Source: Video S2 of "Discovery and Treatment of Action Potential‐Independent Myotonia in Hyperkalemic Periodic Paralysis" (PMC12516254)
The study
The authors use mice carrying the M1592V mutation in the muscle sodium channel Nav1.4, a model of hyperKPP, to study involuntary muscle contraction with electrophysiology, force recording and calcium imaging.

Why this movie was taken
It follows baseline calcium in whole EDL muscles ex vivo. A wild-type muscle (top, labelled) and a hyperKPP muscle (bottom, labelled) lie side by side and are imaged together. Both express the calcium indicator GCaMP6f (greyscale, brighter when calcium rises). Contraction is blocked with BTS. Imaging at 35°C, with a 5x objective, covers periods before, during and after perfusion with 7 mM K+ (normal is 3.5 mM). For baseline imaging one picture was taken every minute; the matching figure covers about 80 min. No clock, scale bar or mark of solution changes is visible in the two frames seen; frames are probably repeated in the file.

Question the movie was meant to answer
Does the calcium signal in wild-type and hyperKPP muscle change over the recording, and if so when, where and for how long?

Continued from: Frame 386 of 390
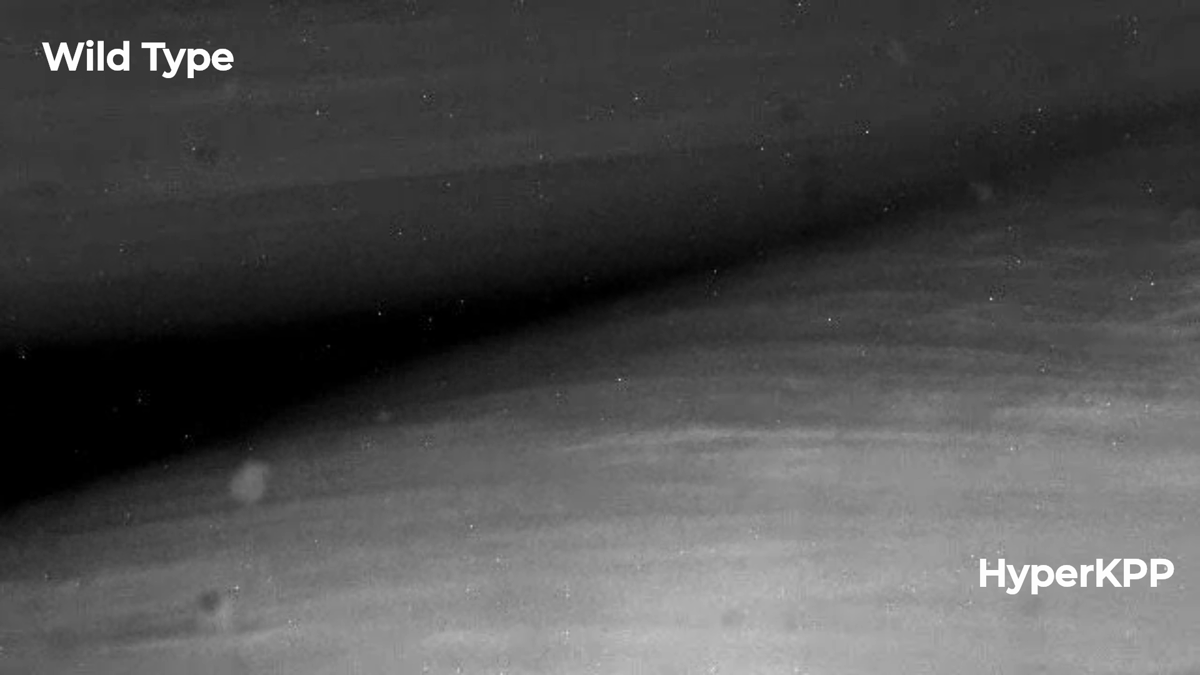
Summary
Skeletal fibres keep resting calcium low while Nav1.4 is closed and SERCA returns calcium to the sarcoplasmic reticulum; depolarization acts through Cav1.1 to open RyR1. At frame 1 both muscles were dim. One hyperKPP fibre flashed along its visible length in a single picture (frames 31 to 35) and had recovered in the next, as expected for action potentials. From about frame 51, GCaMP6f brightened across many mutant fibres, fastest until about frame 91 and more slowly to about frame 191. It levelled off between about frames 241 and 266, about three times its starting brightness in the brightest bands, and stayed high to frame 386. Wild-type fibres gained only about a fifth. The file holds 78 different pictures, about five frames each; at one a minute, the rise began about 10 min in and the plateau was reached at about 50 min.

Leaky M1592V channels probably kept mutant fibres partly depolarized, so release exceeded clearance until a higher balance was reached. Asynchronous firing is a weaker explanation, because no fibres flashed on and off during the rise, though voltage was not measured. The mutant muscle also widened and its fibres became wavy as calcium rose, and one spot flared and travelled around frames 306 to 340.

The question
The movie answers this partly. Calcium signal rises strongly in the hyperKPP muscle and only slightly in the wild-type muscle: compare frames 1, 91 and 191. The sustained rise starts between about frames 51 and 56, is half complete near frame 110, is strongest in the broad bands farthest from the wild-type muscle, and lasts to the end without clear recovery (frames 291 and 386). The shared light and bath make a lighting artefact unlikely, but mutant tissue shifts in position and focus, so the size of the rise is uncertain. Both muscles jump in position just before the rise (frames 50 to 51), and the mutant shifts again at frame 266; these might be solution changes, but nothing marks them. The movie therefore cannot show whether 7 mM K+ triggered the rise or whether it outlasted washout. It shows one muscle per genotype.

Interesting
A single mutant fibre flashed before the general rise (frames 31 to 35), and a much weaker streak followed at frames 42 to 45; no such stripes appeared afterwards. Fibres may fire while only mildly depolarized and become inexcitable as depolarization deepens, with calcium then rising without action potentials. I am confident of the first flash, but not of its cause or of this sequence. Faster imaging with a neuromuscular blocker, then with tetrodotoxin, would separate nerve-driven, muscle-driven and firing-independent calcium.

The mutant muscle widened by more than a quarter between about frames 61 and 191, while fibres nearest the wild-type muscle became wavy; from about frame 241 it narrowed part of the way back although calcium stayed high. Fibres may have shortened and bulged despite BTS, as isolated M1592V muscle can develop unstimulated force (PMC4760441), or the tissue may have swollen, rolled or slipped. Confidence in the width change is good, and in a contractile cause low. Simultaneous force recording, a higher BTS dose and sarcomere-length measurement would test it.

The calcium plateau is uneven, brightest in bands far from the wild-type muscle, and reached later toward the wavy end. Fibres may differ in depolarization or calcium clearance, but indicator content, depth and focus could explain it too. Confidence is low to moderate. Ratiometric calcium imaging, membrane-potential recording and fibre typing of the same regions would tell.

